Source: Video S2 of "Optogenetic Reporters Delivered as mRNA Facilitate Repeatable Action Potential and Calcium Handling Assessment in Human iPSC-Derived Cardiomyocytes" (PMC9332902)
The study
The authors transfect cardiomyocytes differentiated from human induced pluripotent stem cells (hiPSC-CMs) with modified mRNA encoding genetically encoded voltage or calcium indicators, and test whether these can be used in place of organic dyes to record action potentials and calcium transients.

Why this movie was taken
It is part of the first tests of the calcium indicator jRCaMP1b in living hiPSC-CMs. Cells were transfected with jRCaMP1b modified mRNA; no drug treatment is mentioned. Single panel, one red channel: jRCaMP1b, an mRuby-based sensor of cytosolic free calcium, designed to be brighter when calcium is higher. No other marker is shown. Live imaging of jRCaMP1b in the study used an EVOS M7000 with a Texas Red light cube, probably also here. Frame interval, playback speed, day after transfection and scale are not stated, and no clock or scale bar is printed. The file has 421 frames, of which about 239 are distinct, so some are repeats.

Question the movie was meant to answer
Does jRCaMP1b fluorescence change over time in these cells, and if so, how and in which cells?

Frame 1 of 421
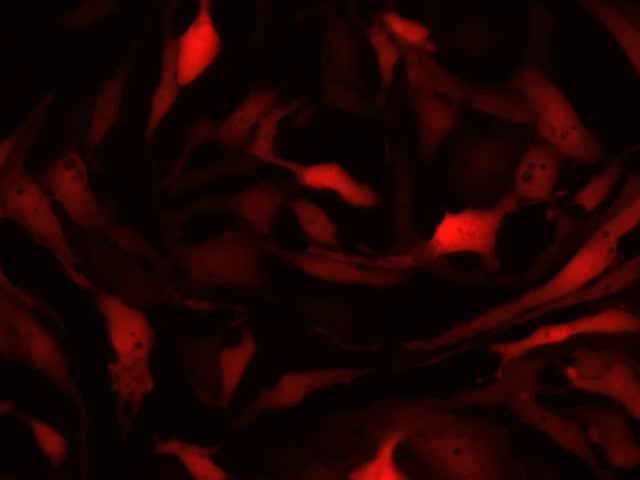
These are cardiomyocytes derived from human induced pluripotent stem cells, which translate transfected mRNA into jRCaMP1b, a cytosolic sensor whose calmodulin domain binds calcium and brightens its mRuby-based fluorophore. Such cells commonly beat on their own: a membrane action potential opens L-type channels, the entering calcium triggers more release through ryanodine receptors, and SERCA and the sodium-calcium exchanger then clear it. Gap junctions can spread the beat between neighbours. The movie asks whether the sensor follows such transients, and in which cells.

Here many spindle-shaped and irregular cells carry sensor throughout their bodies and thin processes, so the mRNA has been translated widely. Their signal ranges from barely visible to very bright, probably in large part because cells took up different amounts of mRNA; a single frame cannot separate sensor amount from calcium level, or from cell thickness. Small round dark spots in several bodies mark places that exclude the sensor, perhaps nucleoli or vacuoles. The dark gaps may be cell-free or hold untransfected cells.

The cells in the close-up are mostly dim, which would fit resting calcium between beats, but low expression would look the same. Only a change within the same cell over time can show calcium activity.

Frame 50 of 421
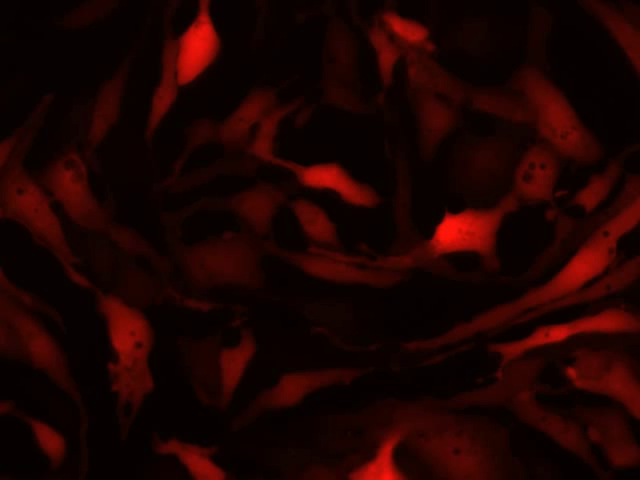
The cells show no clear calcium transient over this interval: jRCaMP1b signal stays level in dim and bright cells alike, and no cell shortens or pulls on its neighbours as a beating cardiomyocyte would. The simplest reading is that cytosolic calcium is near its resting level, with SERCA and the sodium-calcium exchanger balancing any leak, in a pause between beats or in cells that are not firing. With the frame interval unknown, I cannot say how long that pause is, and a brief or small rise could have been missed.

The steadiness does help with the brightest cells. They hold their signal throughout, so they were not caught at the peak of a short transient in the first frame; they probably carry more sensor or are thicker, although sustained high calcium in a stressed cell would look similar. The level signal also gives a baseline for judging any later rise.

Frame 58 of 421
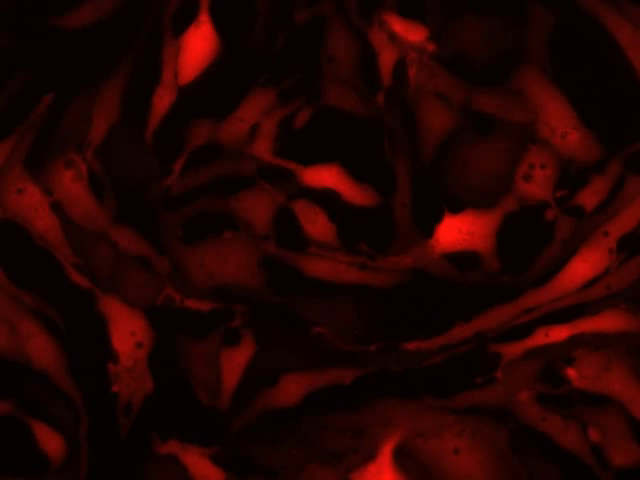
The cells begin a calcium rise together. jRCaMP1b signal climbs in three steps from frame 51, lifting the whole field by about a fifth by frame 58. The slender cell at the lower end of the elongated ones brightens about 1.8-fold and the faint cells wedged between them about 1.5-fold, with smaller gains in the large rounded cell and the elongated cells (about 1.3-fold). Bright cells rise too, by 5 to 15%, so they take part. No wave crosses between the groups.

A shared depolarisation is the likely cause: coupled cells open L-type channels almost together, and ryanodine receptors add stored calcium. In other hiPSC-derived cardiomyocytes, blocking L-type channels abolishes the whole-cell transient (PMC9889838), which makes calcium entry a plausible trigger here. Cells of similar starting brightness gain by different amounts and the sensor-free gaps stay dark, so a lamp change or added background would not explain it. No cell visibly shortens. The rise has not yet peaked or fallen, so a complete transient remains to be shown.

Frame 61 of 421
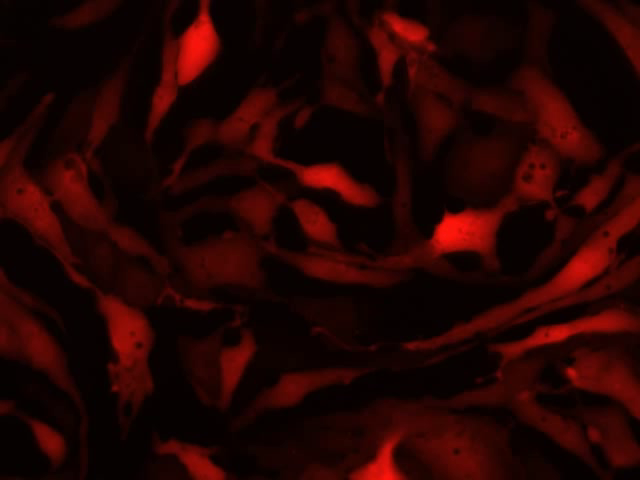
The cells hold the raised calcium level just reached. jRCaMP1b signal stays about a fifth above its starting level across the field, and no group falls back: the faint wedged cells remain about 1.5 to 1.6 times their resting signal, and the large rounded cell beside the spotted one about 1.3 times. No cell shortens or tugs on those it touches.

These frames are essentially one camera picture shown repeatedly, so the standstill says nothing about whether calcium release has paused. It neither supports nor weakens a shared beat; it shows only that the gain is kept and was not a brief flicker. Edges and dark spots look slightly crisper at frame 61 without extra signal, as a compression refresh would produce. If the cells are on the upstroke, with L-type entry and ryanodine-receptor release outpacing SERCA and the sodium-calcium exchanger, the next new picture should be brighter in the same cells.

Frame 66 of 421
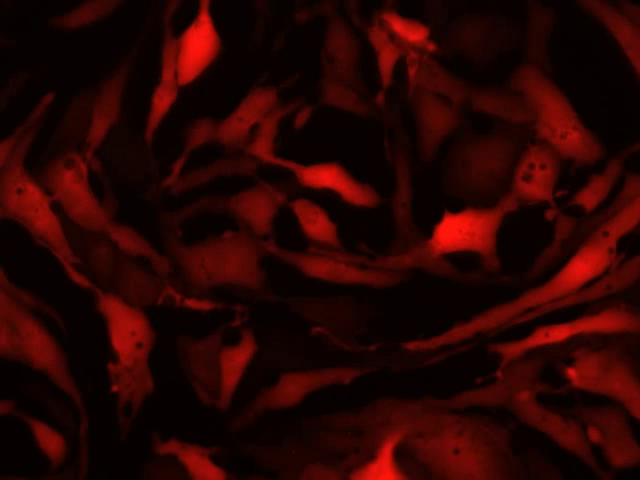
The cells carry the calcium rise well above rest. jRCaMP1b signal steps up at frame 62 and again at frame 66, adding about 13% across the field, so that the elongated cells reach about 1.5 to 1.7 times their resting signal, the wedged cells about 2 times and the slender cell below them about 2.3 times. The large rounded cell reaches about 1.65 times. Bright cells climb with them, by 10 to 30% over rest.

Separate groups rise in the same pictures, with no wave, as expected if gap junctions spread one depolarisation faster than the camera samples. L-type entry and ryanodine-receptor release evidently still exceed removal by SERCA and the sodium-calcium exchanger. Fine texture sharpens in dim cells, but the contrast of small dark spots inside brighter cells changes little between low and raised signal, so a focus shift is unlikely to be the cause. No cell shortens or pulls its neighbours. A fall in the same cells would complete the transient.

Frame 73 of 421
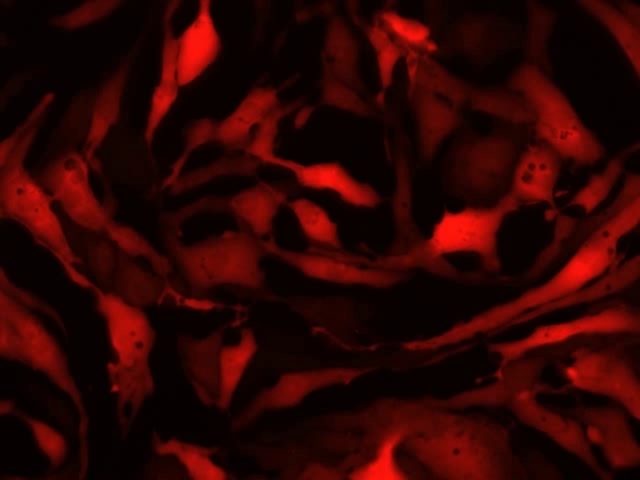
The cells raise cytosolic calcium strongly and nearly reach the top of the upstroke. jRCaMP1b signal climbs in two further steps, at frames 69 and 73, to about 1.6 times the starting level across the field. The elongated cells reach about 1.8 to 2.0 times rest, the wedged cells about 2.2 to 2.4 times and the slender cell below them about 2.7 times; the large rounded cell nearly doubles. All groups gain together with no resolvable wave, which fits a beat shared through gap junctions, with L-type entry triggering ryanodine-receptor release.

Bright cells join in: those below the display limit gain roughly 30 to 45% over rest, while the brightest, angular cell gains about 15% and is probably clipped there. The response differs between cells that started equally bright, and the gaps stay dark, so neither a lamp change nor added background can account for it. No cell visibly shortens, so any contraction is small. The signal has not yet fallen.

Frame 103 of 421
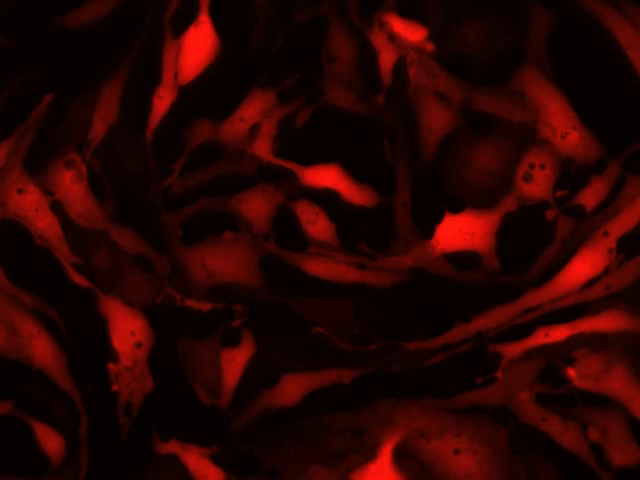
The cells pass the peak of the calcium transient and start to clear it. jRCaMP1b signal tops out around frames 77 to 83, at nearly 1.6 times the starting level across the field, then declines, so that about 70% of the rise remains at frame 103. The upstroke took some 26 to 30 frames; the fall is slower. SERCA returning calcium to the reticulum and the sodium-calcium exchanger exporting it would give this shape, and the slow off-kinetics known for jRCaMP1-type sensors (PMC6422079) may stretch it.

Clearance differs between cells. The slender cell below the elongated ones and the thin processes lose about half their gain, the more left-lying elongated cell loses little, and the bright cells stay near their peak. Cells with more sensor may buffer calcium and fall more slowly, though this is a guess. The signal was level through the resting frames at the start, so bleaching can hardly drive this decline. No cell visibly shortens or relaxes.

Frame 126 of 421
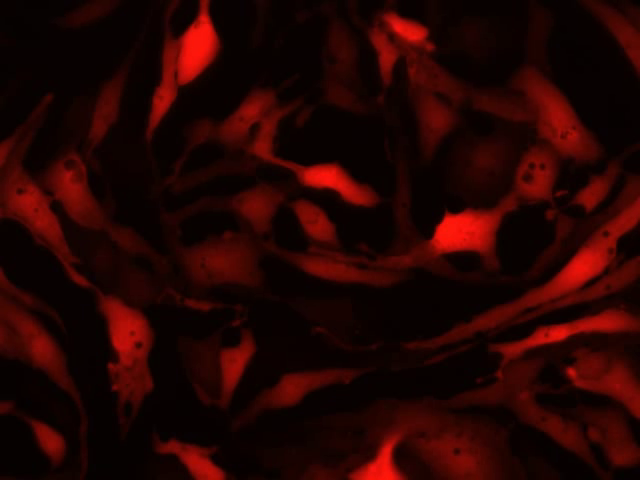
The cells continue to clear calcium and are now about halfway down the transient, with roughly 46% of the rise left across the field. jRCaMP1b signal falls in step after small step without a new rise: the slender cell below the elongated ones drops from about 1.8 to 1.4 times rest, the wedged cells from about 1.8 to 1.4, and the large rounded cell from about 1.7 to 1.4. The elongated cells lose less, and the brighter cells only begin to fall.

SERCA and the sodium-calcium exchanger acting on a falling calcium level would give this curved decline. Differences in pump activity, in sensor amount and so calcium buffering, or in cell thickness could set each cell's rate. Fading in many separated cells suits recovery from a shared beat. Bleaching fits poorly, because resting signal did not fade at the start and the cells that started dimmest now lose most in proportion. No cell visibly changes length, so mechanical relaxation is not evident.

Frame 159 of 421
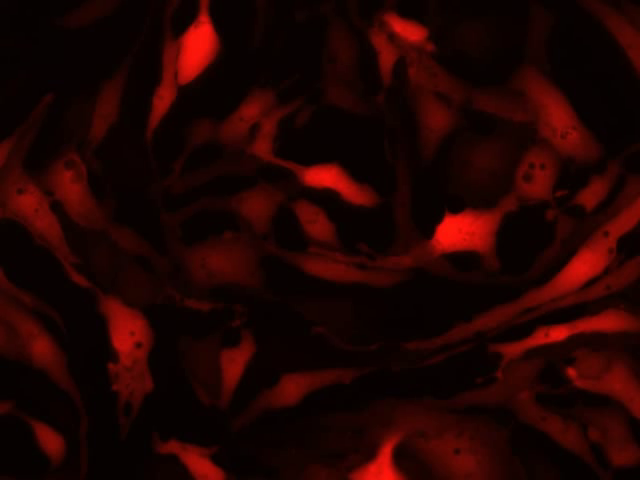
The cells clear about half of the calcium signal that was left, so that about a quarter of the rise remains across the field. jRCaMP1b signal in the faint wedged cells and the slender cell below them is within about 15% of rest, and the broad cell, the spread cell at the lower edge and the elongated cells are about 20 to 35% above it. Bright cells now fall too, most clearly those below the display limit. No wave crosses between the groups and no new rise begins.

A fast start that slows near rest is what SERCA and the sodium-calcium exchanger should produce as free calcium drops. The long fall does not require bleaching: every group is still at or above its own starting signal. The order is consistent, with dim cells recovering first and cells rich in sensor lagging, which would fit calcium buffering by the sensor itself, although intrinsic differences between cells are also possible. No cell visibly changes length or pulls its neighbours.

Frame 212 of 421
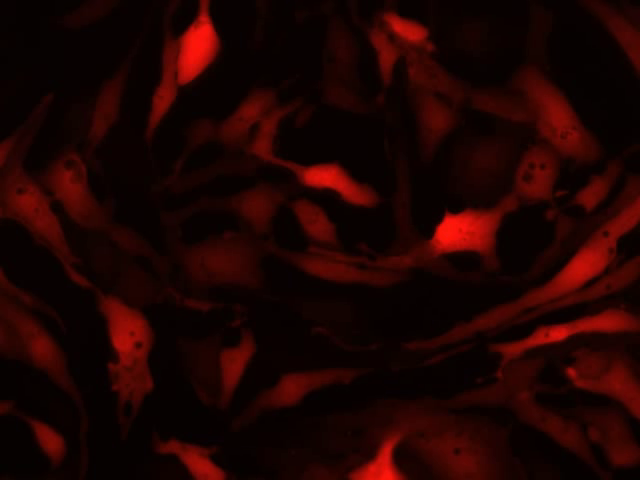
The cells finish most of their recovery, with only about a tenth of the calcium rise left and no new one. jRCaMP1b signal in the faint wedged cells, the slender cell below them and the large rounded cell is within about 10% of rest. The broad cell and the more left-lying elongated cell stay about 12 to 17% above it, and the bright cells fall slowly toward it. No cell visibly shortens or relaxes.

The decline keeps flattening, roughly exponential in many cells, as expected when SERCA and the sodium-calcium exchanger remove progressively less calcium near rest. It is long because sensor-rich cells lag and because the sensor itself may release calcium slowly. Bleaching is not needed to explain it: the signal is settling onto the level of the first frames, not sinking below it. The cells are most simply read as nearing diastolic calcium between beats. One large, shared transient has been seen; whether these cells fire repeatedly is still open.

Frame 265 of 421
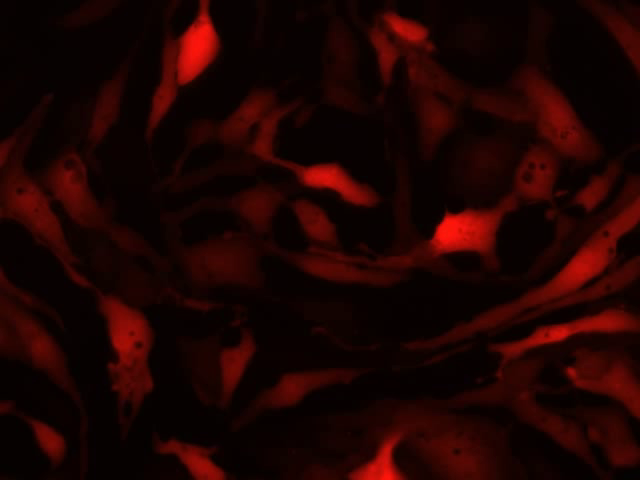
The cells settle close to resting calcium, with no second rise. jRCaMP1b signal drops only 3 to 4% across the field, leaving about 5% of the earlier rise. The faint wedged cells, the slender cell below them, the spotted cell and the large rounded cell are within about 3% of their first-frame signal. The bright cells and the elongated cell furthest left still ease down and lie 4 to 8% above rest. No cell shortens or tugs on its neighbours.

Entry and leak are probably almost balanced by SERCA and the sodium-calcium exchanger, with the last slow fall confined mainly to sensor-rich cells. Returning to the starting level also shows that bleaching has cost the sensor little so far. The earlier transient was large, so a similar one would be easy to see here; its absence means a real pause between beats, of unknown duration. Slow pacemaking, occasional firing or a single event all remain possible, and regular beating is not yet shown.

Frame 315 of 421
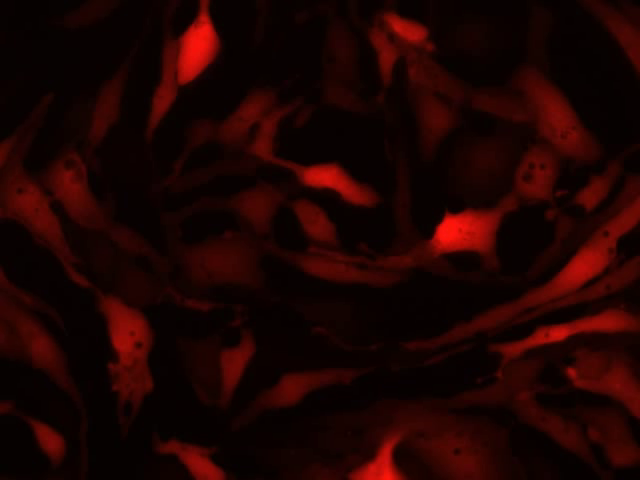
The cells rest at diastolic calcium for nearly all of this interval. jRCaMP1b signal is level across the field, and most cells lie within a few percent of their first-frame signal, so they have recovered fully from the transient. The brightest cells finish their slow fall. No cell visibly shortens.

Calcium entry and leak are probably balanced by SERCA and the sodium-calcium exchanger. Since the signal returns to its starting level and does not undershoot it, bleaching is negligible over this recording so far, and the long decline was recovery and not loss of sensor. At the last frames the field gains about 1%, mostly in dim cells and thin processes, whose margins look crisper. That could be the foot of another rise, with L-type entry just beginning, but a compression refresh falls on the same picture and explains so small a change equally well. The steady baseline should make any new upstroke easy to recognise.

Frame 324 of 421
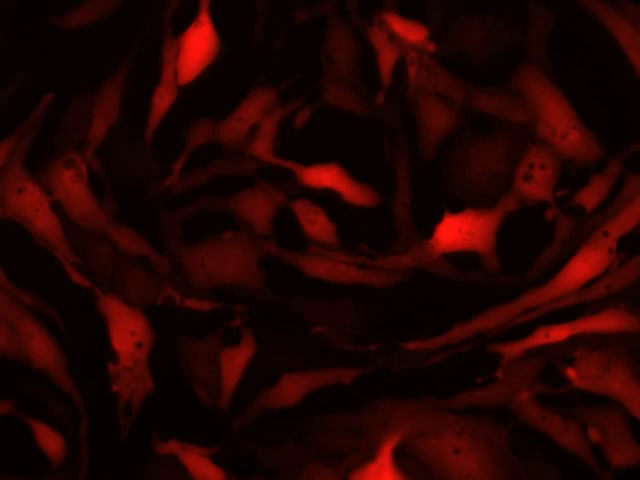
The cells fire a second shared calcium rise. After one level picture, jRCaMP1b signal climbs in steps from frame 317 and lifts the field by about 17% by frame 324. The cells that led before lead again: the slender cell below the elongated ones reaches about 1.8 times rest and the wedged cells nearly 1.6 times. The elongated cells, the broad cell and the large rounded cell rise to about 1.3 to 1.4 times, and the bright cells by 5 to 20%. Groups rise together, without a resolvable wave, as coupled cells sharing a depolarisation should when L-type entry triggers ryanodine-receptor release.

The onset comes about 265 frames after the first, and each group has gained about as much as at the same stage then. This repeat makes recurrent spontaneous activity likely, though two events cannot establish a regular rhythm and the real interval is unknown. Bleaching cannot restore signal, and unequal gains in equally bright cells argue against a lamp change. No cell visibly shortens.

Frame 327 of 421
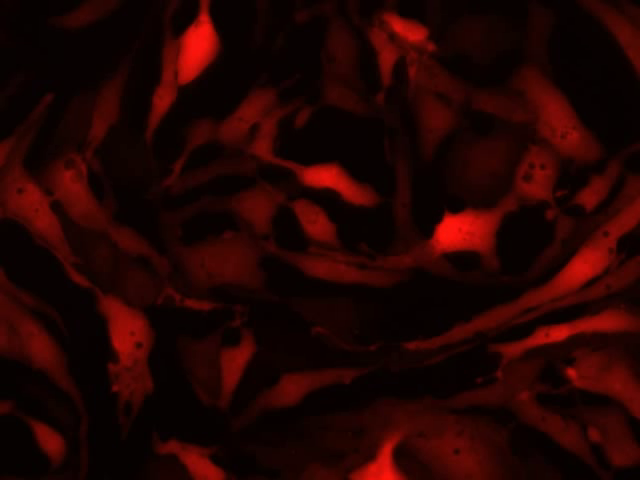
The cells keep the raised calcium level of the second upstroke. jRCaMP1b signal remains about a fifth above rest across the field, with the slender cell below the elongated ones at about 1.8 times rest, the wedged cells near 1.6 times and the large rounded cell at about 1.3 times. The long, tapering cells below the bright angular one and the bright cells also hold. No cell shortens or pulls its neighbours.

These three frame steps mostly repeat one camera picture, so they do not show a plateau in calcium or a balance of release and removal. The level is also far below the first transient's peak, and the first upstroke had an equally flat stretch at the same stage, which makes a true peak unlikely. Margins sharpen slightly without added signal, as compression would produce. Holding the gain does rule out a one-frame flicker. If L-type entry and ryanodine-receptor release still lead, the next new picture should be brighter.

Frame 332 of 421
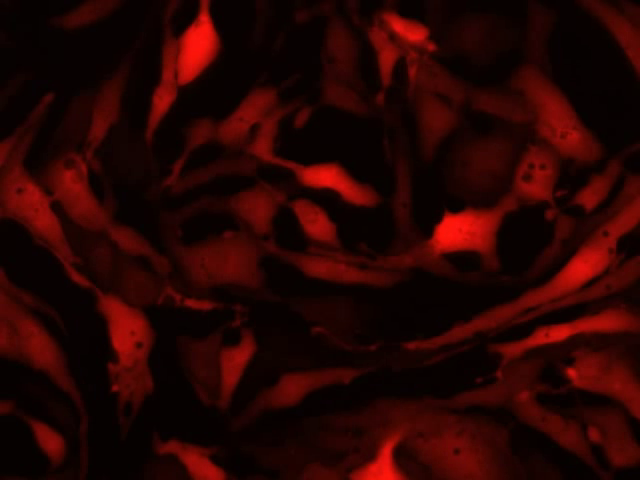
The cells drive the second calcium rise strongly upward. jRCaMP1b signal steps up at frames 328 and 332 and adds about 12% across the field, reaching more than 60% of the first transient's height. The elongated cells go from about 1.35 to 1.6 times rest, the wedged cells from about 1.55 to 1.8 or more, the broad cell from about 1.35 to 1.75 and the large rounded cell from about 1.3 to 1.6. Bright cells below the display limit gain as well.

The same cells gain in the same proportions as in the first rise, so each cell has its own reproducible response. This fits a recurring shared depolarisation, with L-type entry and ryanodine-receptor release outpacing SERCA and the sodium-calcium exchanger, read out through differing amounts of sensor. The gaps stay dark, so added background is unlikely. Dim edges sharpen as signal rises, probably through compression. No cell visibly shortens. The fall that would complete the transient has not yet appeared.

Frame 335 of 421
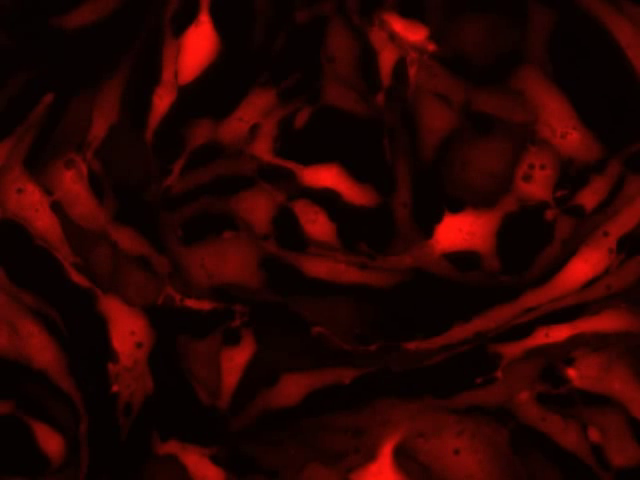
The cells are still climbing toward the top of the second calcium transient. jRCaMP1b signal holds for two frames and then steps up at frame 335 by about 6% across the field, to roughly three quarters of the first transient's height. The slender cell below the elongated ones reaches about 2.4 times rest, the wedged cells about 2.1 times, the elongated cells about 1.7 to 1.8 times and the large rounded cell about 1.7 times; bright cells gain a few percent more.

The gain appears in all groups in one picture, so it is not merely sharper margins, although edges do look crisper too. L-type entry and ryanodine-receptor release therefore still exceed clearance by SERCA and the sodium-calcium exchanger, or the sensor is still catching up with calcium that has already risen. The level remains below the first peak, so this is probably not yet the top. No cell visibly shortens, and the decline has not begun.

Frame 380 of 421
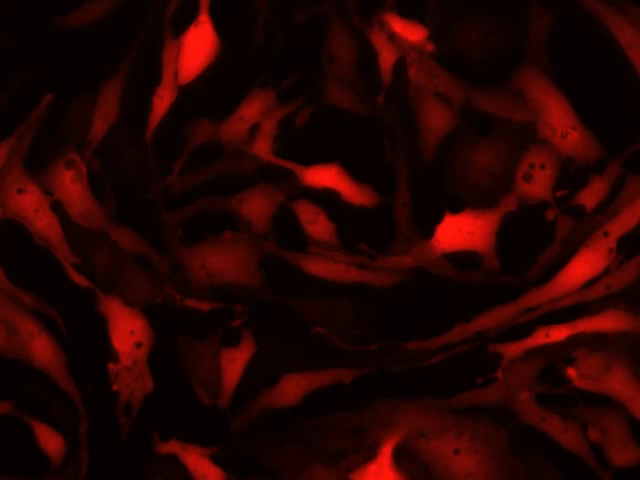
The cells reach the second calcium peak and then begin to recover. jRCaMP1b signal climbs a further 7 to 8% to a top around frames 343 to 349, slightly lower than the first, then falls until about 55% of the rise remains. The upstroke again lasted some 26 to 30 frames, and the fall is again slower. SERCA and the sodium-calcium exchanger clear calcium this way, with the sensor's slow off-kinetics possibly stretching the decline.

Cells recover in the same order as before: the slender cell below the elongated ones and the thin processes fall quickly, the elongated and broad cells more slowly, and the bright cells stay near peak. This repeatable cell-by-cell pattern favours calcium over lamp, focus or compression cycles, which would not give equally bright cells different kinetics. The near-equal peaks show that bleaching is minor. No cell visibly changes length, and small sensor-free spots stay in place, so any contraction is too small to resolve here.

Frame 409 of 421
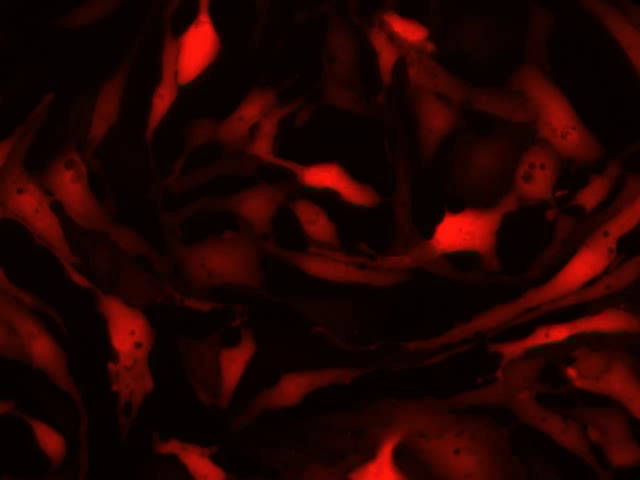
The cells continue clearing calcium from the second transient, going from about 55% to a third of the rise across the field. jRCaMP1b signal in the faint wedged cells and the thin processes falls to about 1.2 times rest, as does the slender cell below the elongated ones. The large rounded cell, the spread cell at the lower edge and the elongated cells are about 1.2 to 1.45 times rest, and the brighter cells have started their slower decline. Separate groups fade together in small steps, without a wave or a new rise.

The course matches the first decline, which suits SERCA and the sodium-calcium exchanger working on the same load of calcium with similar capacity. Sensor-rich cells again lag, perhaps because their sensor buffers more calcium. Bleaching is an unlikely contributor, because the first fall returned to the starting level. No cell visibly changes length. Recurrent shared calcium activity is well supported, with no evident contraction.

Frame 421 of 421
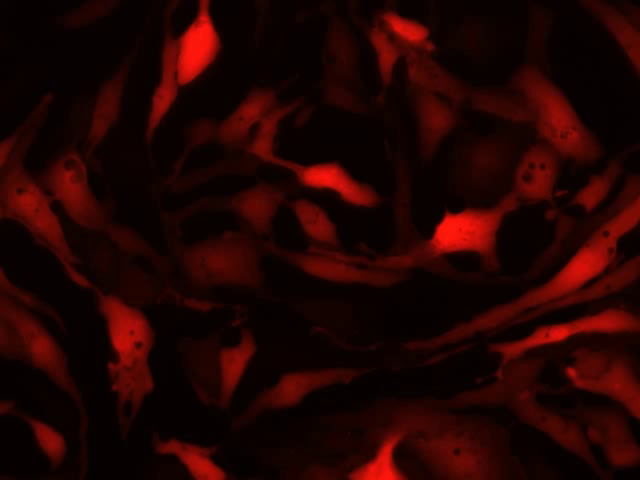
The cells end the recording still in the decline of the second calcium transient, not at rest, with no third rise. jRCaMP1b signal drops by about 2% more, leaving about 28% of the rise across the field. The slender cell below the elongated ones has lost about nine tenths of its gain, the wedged cells nearly as much, and the elongated cells are still about 1.3 to 1.4 times rest. Several bright cells keep more than half of their gain. No cell visibly shortens.

SERCA and the sodium-calcium exchanger are probably still removing calcium, slowly in cells with much sensor. Two large transients with the same shape, the same order of recovery and closely repeated amplitudes show shared, recurring calcium activity, most simply spontaneous beats spread through gap junctions. The bright cells take part as well; their smaller fractional change comes partly from the display limit in the very brightest. Two events cannot prove a regular rhythm, and contraction is not shown.

